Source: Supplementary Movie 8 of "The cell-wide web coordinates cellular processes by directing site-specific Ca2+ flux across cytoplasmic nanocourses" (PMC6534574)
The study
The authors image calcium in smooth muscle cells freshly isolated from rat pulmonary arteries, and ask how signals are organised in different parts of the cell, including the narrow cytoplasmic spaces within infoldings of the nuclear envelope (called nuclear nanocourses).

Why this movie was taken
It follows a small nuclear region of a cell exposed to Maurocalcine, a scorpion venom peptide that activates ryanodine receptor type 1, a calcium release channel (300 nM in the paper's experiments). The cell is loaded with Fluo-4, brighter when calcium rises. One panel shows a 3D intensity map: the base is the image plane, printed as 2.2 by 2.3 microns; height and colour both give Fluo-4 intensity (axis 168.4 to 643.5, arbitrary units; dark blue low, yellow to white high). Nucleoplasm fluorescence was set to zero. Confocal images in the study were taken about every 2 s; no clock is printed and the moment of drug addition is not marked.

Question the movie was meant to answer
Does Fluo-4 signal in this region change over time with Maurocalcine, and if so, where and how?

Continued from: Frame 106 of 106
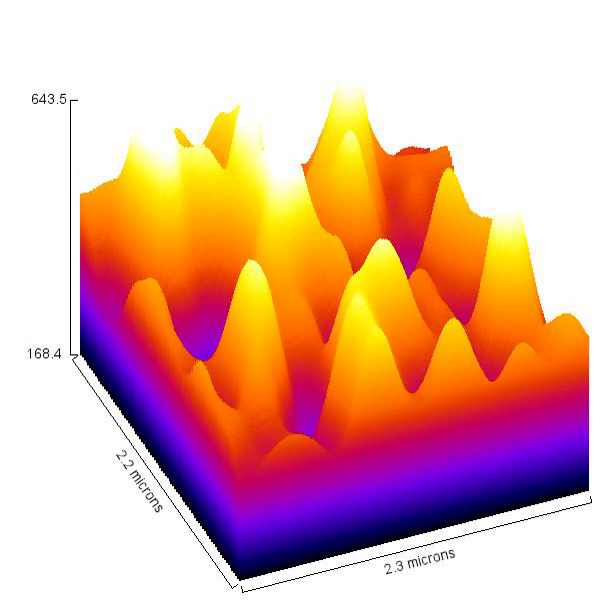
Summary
Nanocourses carry cytoplasm into the nucleus between folds of nuclear envelope, whose lumen joins the sarcoplasmic reticulum [PMC7587525]. RyR1 there, if present, could release stored calcium into narrow clefts faster than buffers and SERCA clear it. Times below assume one scan per frame, about 2 s, and run from the movie's start, not drug addition.

For about the first 50 s (frames 1–24) Fluo-4 fluctuated around a low level, including a one-frame flash at frame 18 (34 s). Gains then began to accumulate in uneven steps. The average over the visible region was about 16% of the display range in frames 1–10, 21% in 25–30, 33% in 37–48, 51% in 70–83 and 64% in 98–106. The dominant edge site fell steeply by frame 41 (80 s) as interior sites rose. The tallest interior peaks touched the scale limit from about frames 72–76 (142–150 s). The largest surge, at frame 98 (194 s), raised almost the whole region in one step and then faded.

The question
The signal changes clearly. Comparing frames 1, 13 and 24 with 62 and 106, Fluo-4 rises from scattered peaks and low ridges to a high signal almost everywhere. Interior peaks end highest, but trough floors rise greatly too; late in the movie, unsaturated bright and dim sites gain similar amounts. The initially brightest edge site declines.

It only partly answers whether Maurocalcine causes this. A lasting rise fits RyR1 release, but there is no marked baseline or untreated control, and saturation hides the largest peaks. In the study's companion movie of another nucleus given angiotensin II, signal also rises, then falls back, so a slow rise alone does not identify RyR1. The movie does not locate RyR1, and calcin binding residues are conserved across RyR isoforms [PMC10208580].

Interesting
First, the map of peaks is replaced as the edge site falls: by about frame 60 it no longer resembles the first frames, without sideways sliding, and is then stable while signal keeps rising. Different clefts may have entered the focal plane, or one store may have emptied. In the angiotensin movie, patches of similar size keep more of their map, and the companion whole-cell Maurocalcine movie shows the cell elongating, so movement is plausible. The late rise is better protected from this concern. A calcium-insensitive membrane dye, z-stacks and a luminal calcium sensor would separate these.

Second, some deep troughs keep roughly their places while their floors rise. Calcium may leak from clefts into adjacent nucleoplasm, though out-of-focus light or a general rise could do the same. I am moderately sure of the pattern, not its cause. A nucleus-targeted calcium indicator, with envelope imaging, would test it.

Third, surges come in two kinds. Some are nearly region-wide, as at frames 18, 38 and 98; others are local, such as the site that flares at 60 and 82. Hotspots in these myocytes normally fluctuate asynchronously [PMC7587525], so the shared swings suggest bulk calcium or focus. Calcium-induced release between clefts is less likely if RyR1 dominates, because RyR1 is relatively insensitive to it [PMC7587525]. My confidence is low at this frame rate. Faster imaging of nanocourses and bulk cytoplasm together, with RyR block or RyR1 knockdown, would test it.

